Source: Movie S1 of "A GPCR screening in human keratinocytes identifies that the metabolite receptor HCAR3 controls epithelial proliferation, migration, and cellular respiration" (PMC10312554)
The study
The authors use siRNA knockdown and inducible overexpression to ask what individual G protein-coupled receptors do in cultured human keratinocytes. One of them is HCAR3, a receptor for metabolites found only in higher primates.

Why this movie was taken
It is a scratch-wound assay. Keratinocytes in 96-well plates were transfected with siRNA and, 72 h later, when confluent, scratched with a wound-making tool. Top panel, labelled siCtrl: non-targeting control siRNA. Bottom panel, labelled siHCAR3: siRNA against HCAR3. The legend does not say whether the cells are the N/TERT2G line or primary human epidermal keratinocytes; both were used in the study. The images are greyscale, apparently transmitted light, with no fluorescent marker; the cell-free strip down the middle of each panel in the first frame is the scratch. One frame every 15 min for 24 h; the file repeats frames (294 frames, about 98 distinct). No clock is printed. Scale bar (bottom right) 100 µm.

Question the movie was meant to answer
How do the cell sheets and individual cells at the scratch behave over 24 h in each condition, and do the two conditions differ?

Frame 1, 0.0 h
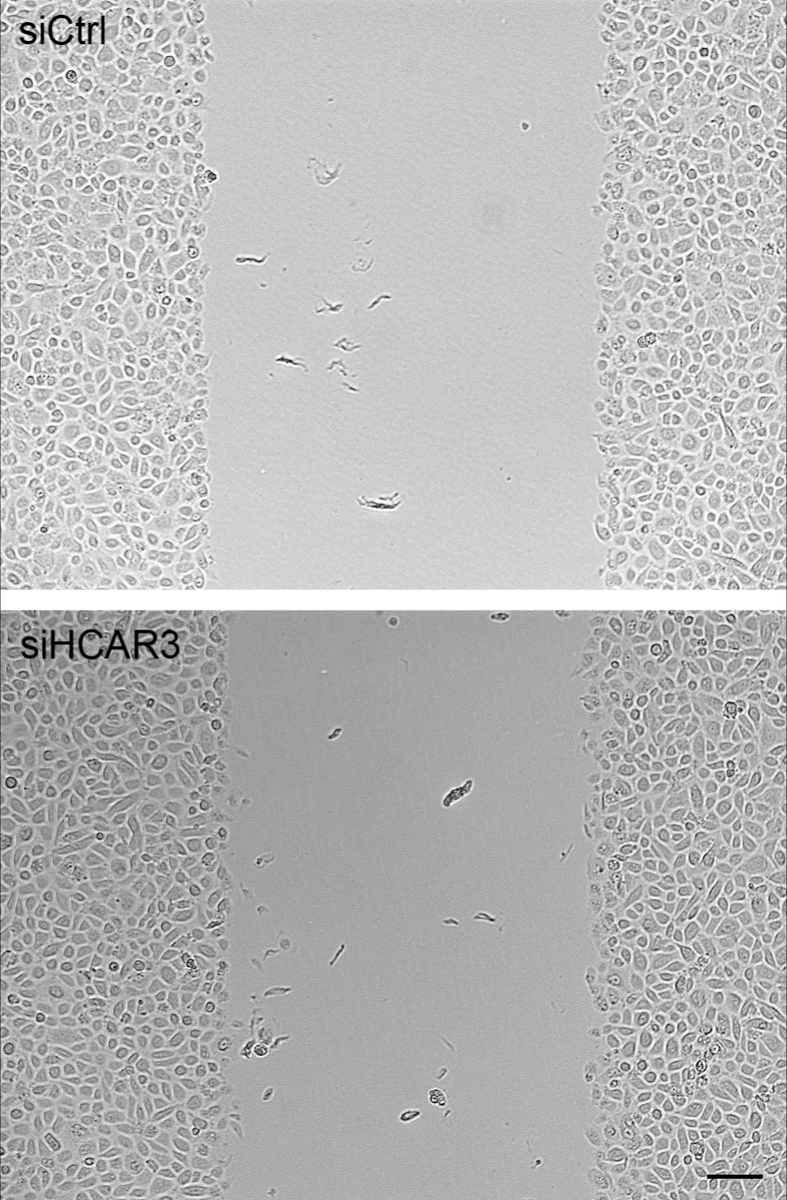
Two sheets of human keratinocytes have just lost their neighbours along a straight front, and what follows will test how an epithelium covers bare substrate. In a confluent sheet, desmosomes and E-cadherin junctions tie the cells together and crowding restrains movement. In other scratch assays, lost contact, damage signals such as released ATP, and EGF-receptor signalling drive edge cells to extend Rac- and Arp2/3-dependent lamellipodia, grip the substrate through integrins and pull followers along. HCAR3 is a Gi-coupled receptor for metabolites including 3-hydroxyoctanoate; the test is whether losing it, 72 h after siRNA, changes that response. Knockdown itself cannot be seen here.

At present both sheets are in a pre-migratory state. Behind each edge, closely packed polygonal cells, with scattered rounded ones, look similar in density in the two conditions, so knockdown has not obviously prevented a monolayer from forming. The front cells are mostly compact and rounded, without broad lamellipodia, as expected before they have had time to repolarise. The gap is roughly 700 µm in control and 640 µm in siHCAR3, where more remnants of torn cells lie near the edge, so later comparison should rest on distance advanced rather than on gap left.

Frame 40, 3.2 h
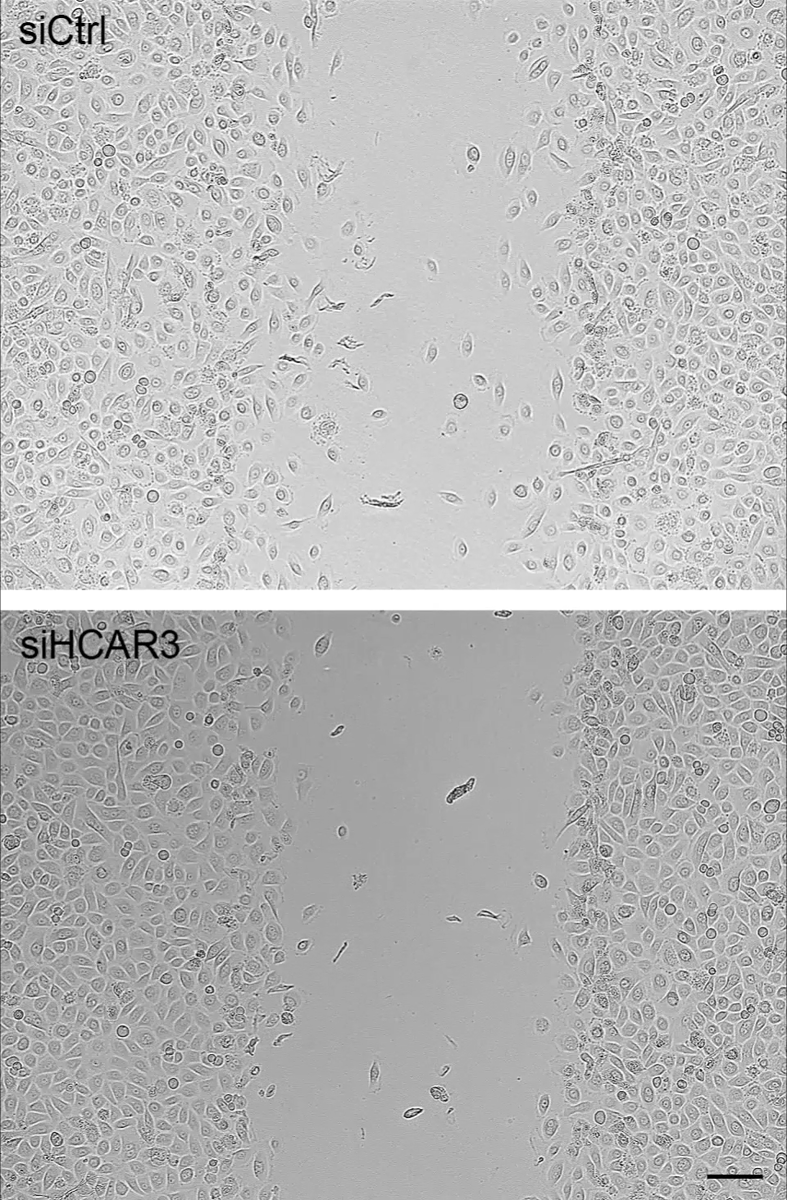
Control keratinocytes have left the pre-migratory state and are crawling out largely as single cells, while siHCAR3 cells advance more slowly and stay together. In control, the first edge cells step out by 0.5-1.1 h; by 1.6-2.1 h many have lost contact with the sheet, each pushing a thin, crescent-shaped lamella into the gap. By 3.2 h many are roughly 100-200 µm out and a few about 300 µm, and cells further back have also spread apart, so motility and loosened adhesion reach into the sheet. On both sides, a band of rounded, granular cells remains near the original edge as others pass it; they are probably damaged by the scratch.

After HCAR3 knockdown, most front cells have moved only about 50-100 µm, few break away and the sheet keeps its polygonal packing. HCAR3 may normally promote protrusion or junction loosening, perhaps through Gi-βγ signalling to PI3K and Rac, but edge damage or well-to-well variation could also contribute.

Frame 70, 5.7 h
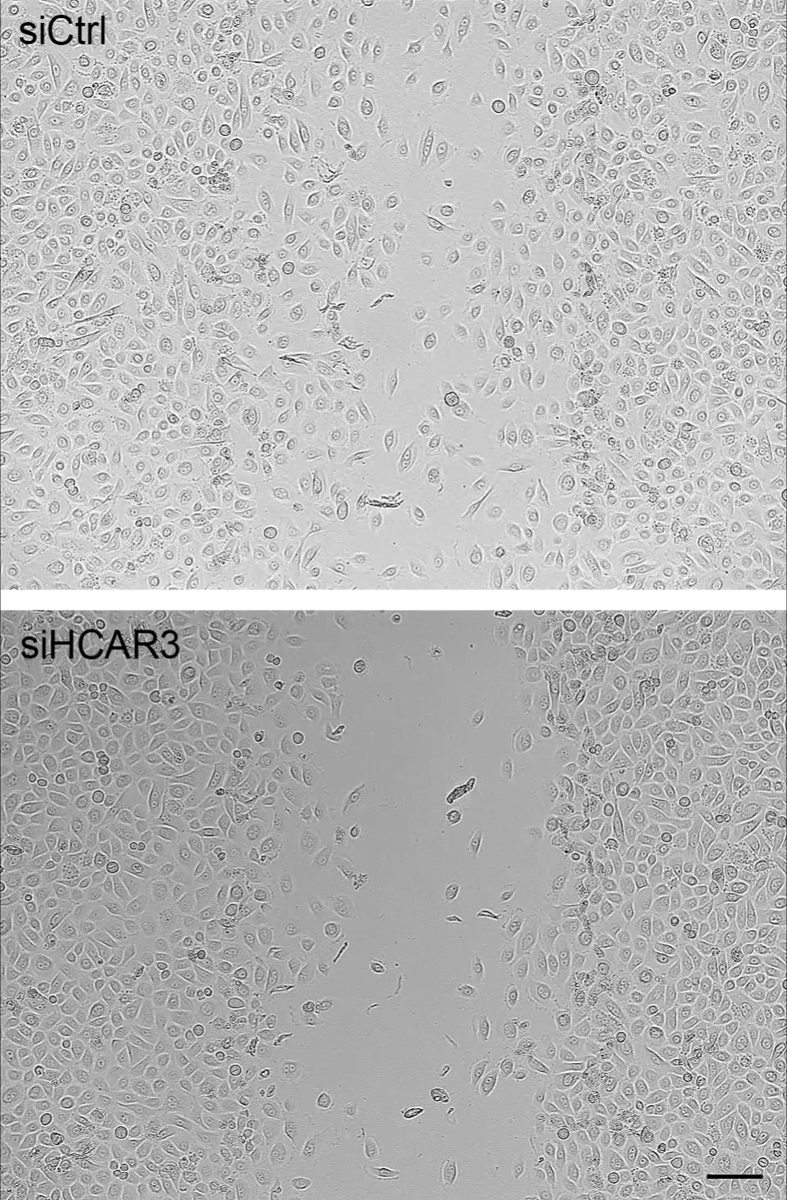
Control keratinocytes keep streaming into the wound as a loose population, and siHCAR3 cells have now entered the same programme, later and less extensively. In control, the main fronts are roughly 300 µm beyond one old edge and 200 µm beyond the other, leaving a central strip only about 200 µm wide that already holds isolated cells. Followers fill in behind the leaders, and cells within the sheet remain spaced apart, so the covering comes mostly from migration and dispersal; 2.5 h is too short for division to contribute much.

The siHCAR3 fronts have advanced about 90-170 µm, unevenly, leaving about 350 µm open. More edge cells now detach, elongate and crawl out singly at about 40 µm/h, close to the few free control cells that can be followed, so my earlier statement that they "stay together" applies mainly to the still polygonal sheet further back. Their fronts gain about 25 µm/h per side against about 37 in control, so a late start explains part of the deficit and a slower supply of cells probably another part. Residual receptor or parallel signals such as EGF-receptor activity may sustain this movement, while slower clearance of edge damage remains an alternative explanation for the delay.

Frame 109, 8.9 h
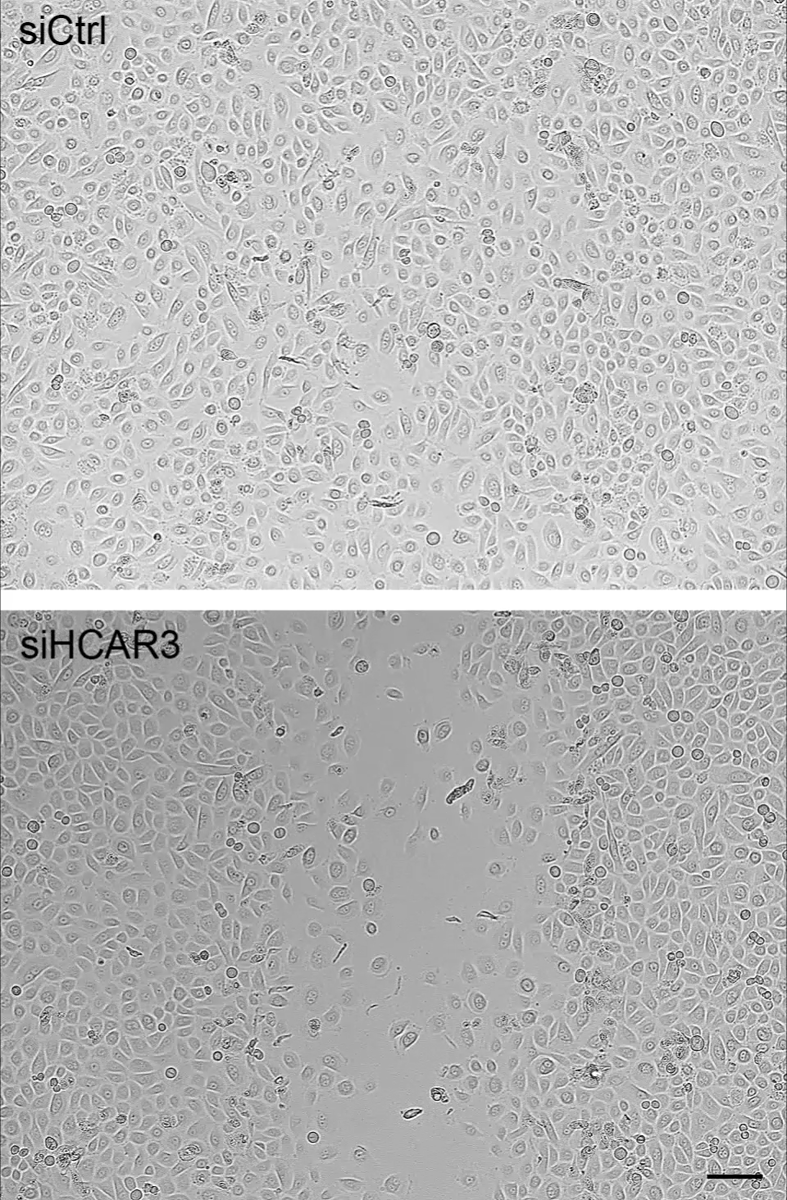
Control keratinocytes have bridged the wound and are beginning to settle into a sheet again, while siHCAR3 cells are still crossing theirs. In control, leaders from the two sides intermingle across most of the midline by about 7.3-7.8 h. Followers then fill in, and by 8.9 h only small openings remain, as both flanks keep flowing inward at about 25 µm/h. Cells on one side of the former gap now look smaller, more polygonal and sharper-bordered, as if crowding and renewed contact are restraining lamellae and rebuilding cadherin junctions. A few rounded doublets may be divisions, but migration still supplies most of the cover. The granular bands at the old edges have broken into clumps, probably carried along by moving cells.

The siHCAR3 fronts are ragged, with single cells ahead of a still tightly packed sheet, and about 250 µm remains open. Their advance has dropped to roughly 15 µm/h per side, well below control's earlier pace, so a late start alone no longer explains the deficit. Cells within the knockdown sheet move about half as fast as those in control, so followers probably arrive slowly behind the leaders; fewer cells released from the sheet, slower crawling or both could sustain it.

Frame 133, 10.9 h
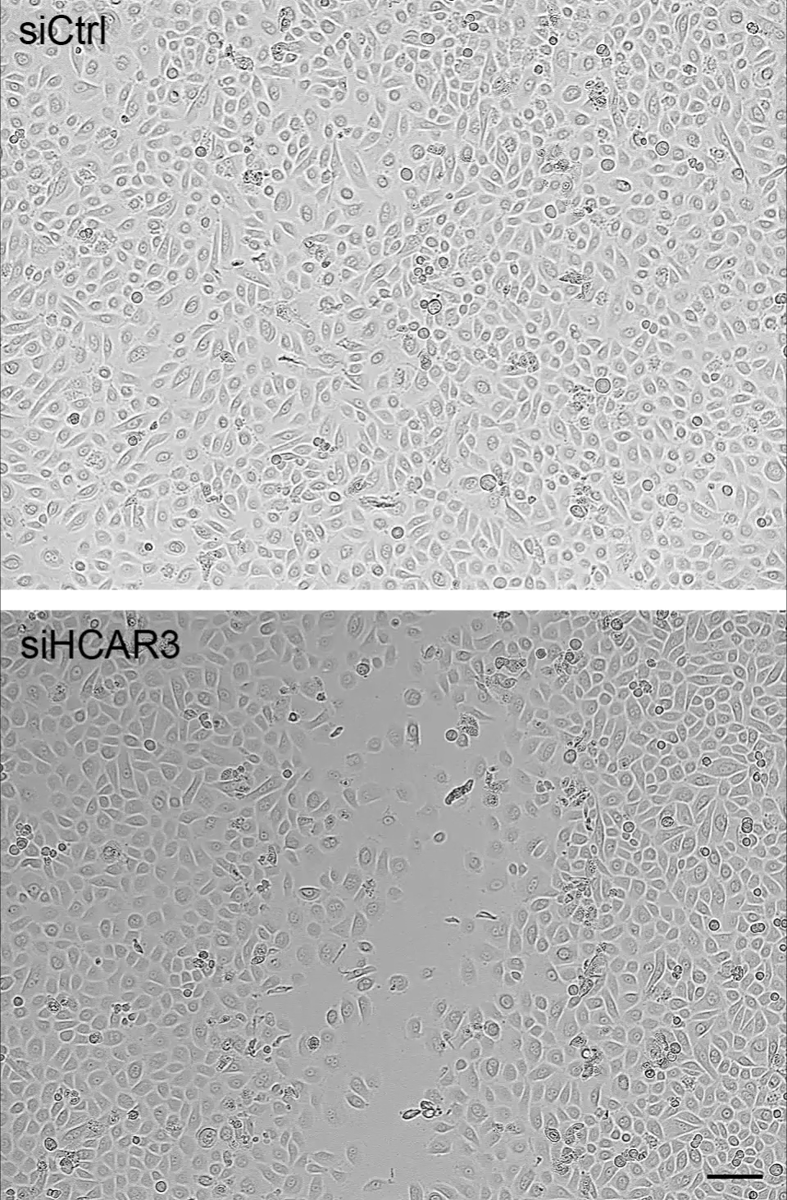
Control keratinocytes are now turning a bridged wound into a more continuous sheet, and both flanks still stream into it. The last openings near the midline shrink and are mostly filled by about 10.2 h, and small polygonal cells extend from one flank across much of the former gap. Movement has not stopped with contact: both flanks converge on the midline at about 20-25 µm/h and have begun to drift together along the wound, so cells are being packed into ground already covered. Near the midline, two large rounded cells at 10.2 h give way to a cluster of about four smaller ones by 10.6 h, probably two divisions, though migration still supplies most of the cover.

The siHCAR3 fronts advance roughly 15 µm/h per side, leaving an irregular opening about 140 µm wide at its core with bare pockets beside it, and a few leaders near the opposite front. Followers fill in behind them, mostly from one flank, while the rear stays tightly packed and slow. This persistence shows that knockdown cells can still protrude and crawl; limited release from the sheet fits their slower closure, but free cells ahead of it have also slowed.

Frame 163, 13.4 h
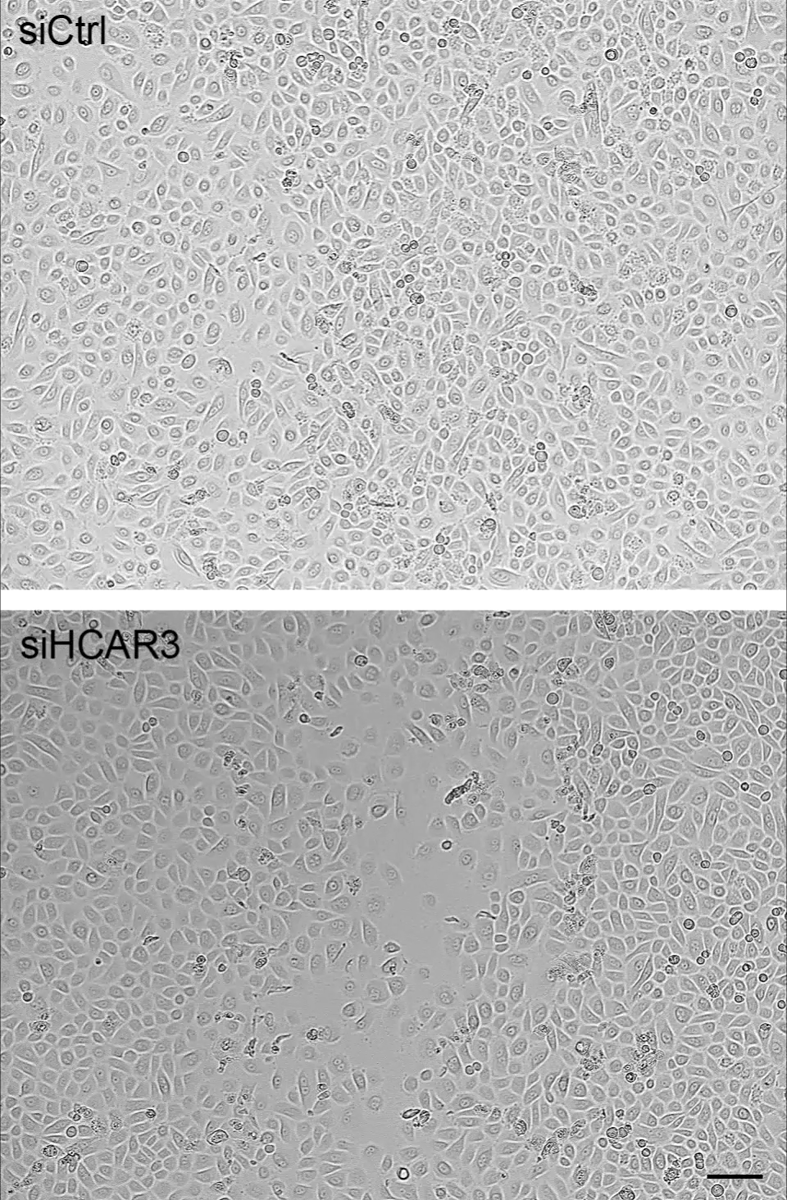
Control keratinocytes are streaming as a covered layer rather than stopping on contact. No net front remains, yet both flanks still converge on the old wound at about 20 µm/h and drift together along it, toward the same end, at 20-25 µm/h. Neighbouring cells share this direction, as expected when junctions couple crawling cells, although elongated cells on the looser flank also slide past one another and small patches of bare substrate still open between them. The other flank stays smaller-celled and more polygonal, but moves no more slowly, so crowding there has not yet damped motility. Scattered rounded cells and doublets are probably divisions adding cells, but some may be dying or loosely attached.

The siHCAR3 cells are bridging unevenly. Leaders now link the two fronts near one end of the wound and single cells approach each other at the other, while roughly 100 µm stays open mid-length. Closure holds at about 15 µm/h per side, with followers filling in behind leaders that themselves gain little. The sheets feeding it move at only about 10-17 µm/h, and the bare strip is sparsely occupied, so contact inhibition within it seems an unlikely main brake; slow supply from the sheet behind fits better, though this does not prove a receptor-specific effect.

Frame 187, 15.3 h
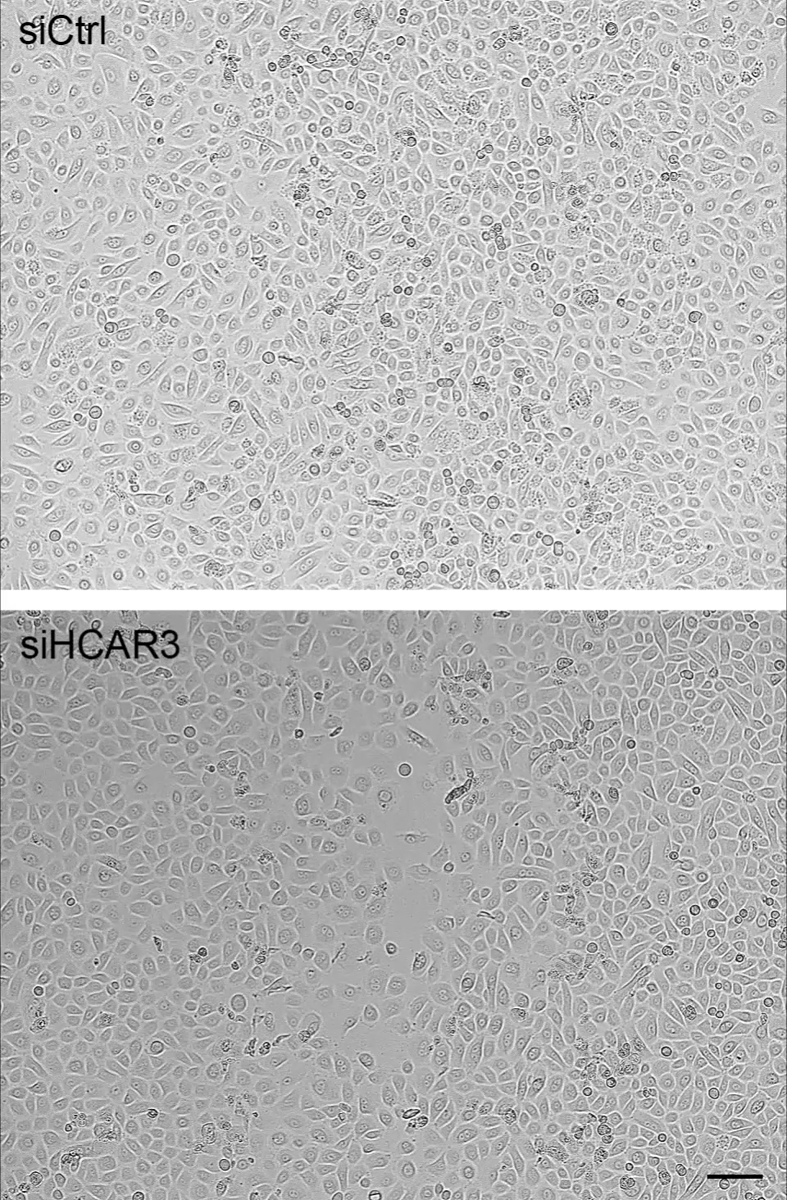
Control keratinocytes remain a motile, covered layer that is now clearly adding cells by division. Both flanks keep drifting together along the wound, one at about 25 µm/h and the other at about 17, and still press inward at 10-20 µm/h, so migration as well as division raises crowding near the old midline. On the looser flank, one cell is rounded at 14.4 h and a doublet by 14.7 h. Another stays rounded until 14.7 h and is paired by 15.0 h, as expected when mitotic cells round up and then split. This strengthens the earlier reading of some doublets as divisions. The small bare patches are mostly covered, but junctions have not yet locked the layer in place.

The siHCAR3 cells are slowly breaking their wound into separate openings. Cells meet across more of it toward one end, while an irregular strip up to roughly 80-100 µm wide persists mid-length. A few spindle-shaped cells lie across this strip with little net progress, and followers close up behind them. One sheet creeps inward at about 9 µm/h and the other at about 3, so closure is fed unequally; this slow supply, with few cells ahead of the sheets, could account for the slow coverage.

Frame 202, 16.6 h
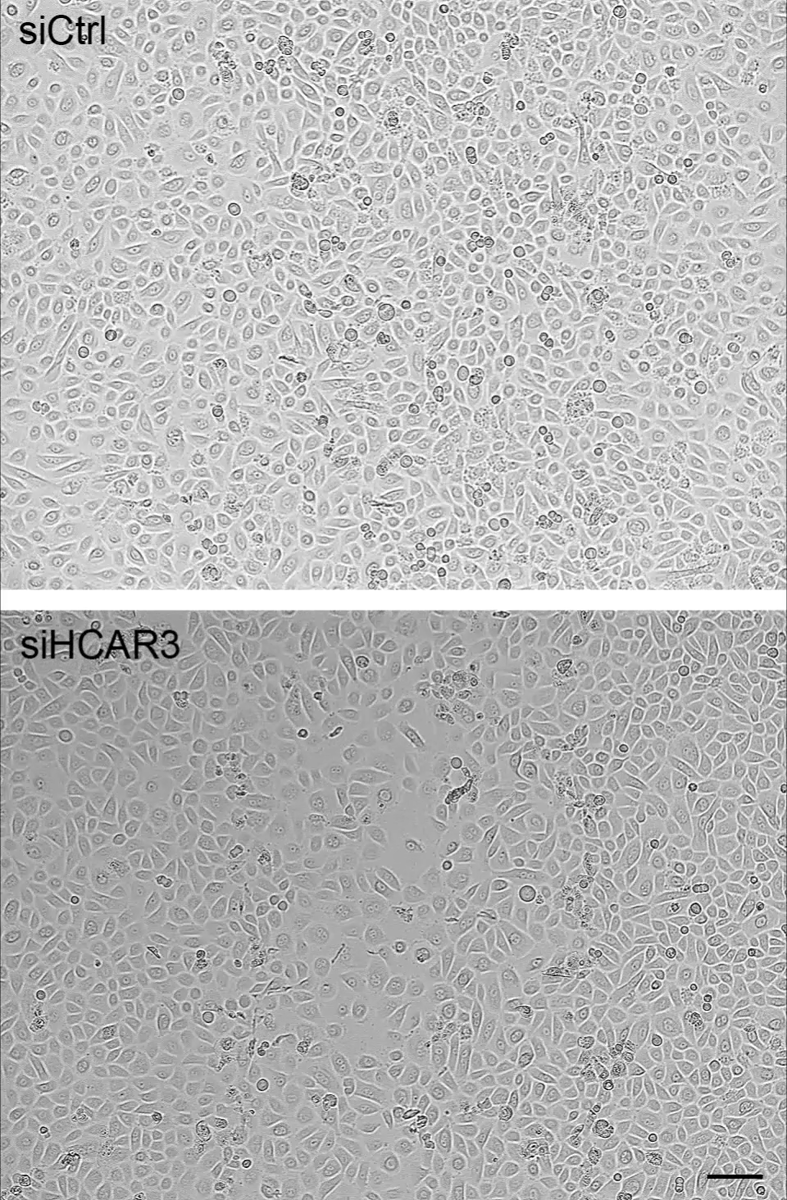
After HCAR3 knockdown, keratinocytes are now joining the two fronts mid-length, turning one irregular strip into separate pockets. Broad, flattened cells move or spread in from both sides, filling much of a stretch that was roughly 80-100 µm wide. A pocket of similar width remains toward one end with an isolated cell inside, and the cover is still thin further along. This local closure shows that these cells can cross bare substrate when enough reach it. Patchy supply from the still compact, slow sheet may matter more, with cell spreading probably helping to close the final distance.

Control keratinocytes have no gap left to close, but continue to drift as a layer along the wound at about 20-30 µm/h on the flanks and more slowly at the crowded midline. Their inward flow is weakening to about 6-11 µm/h, as expected if packing now resists more cells arriving. One rounded cell is drawn out into a dividing-like pair at 16.0 h, while a larger one stays rounded from 16.2 to 16.6 h, possibly in mitosis. Cell addition therefore probably continues alongside movement, gradually increasing crowding without yet stopping it.

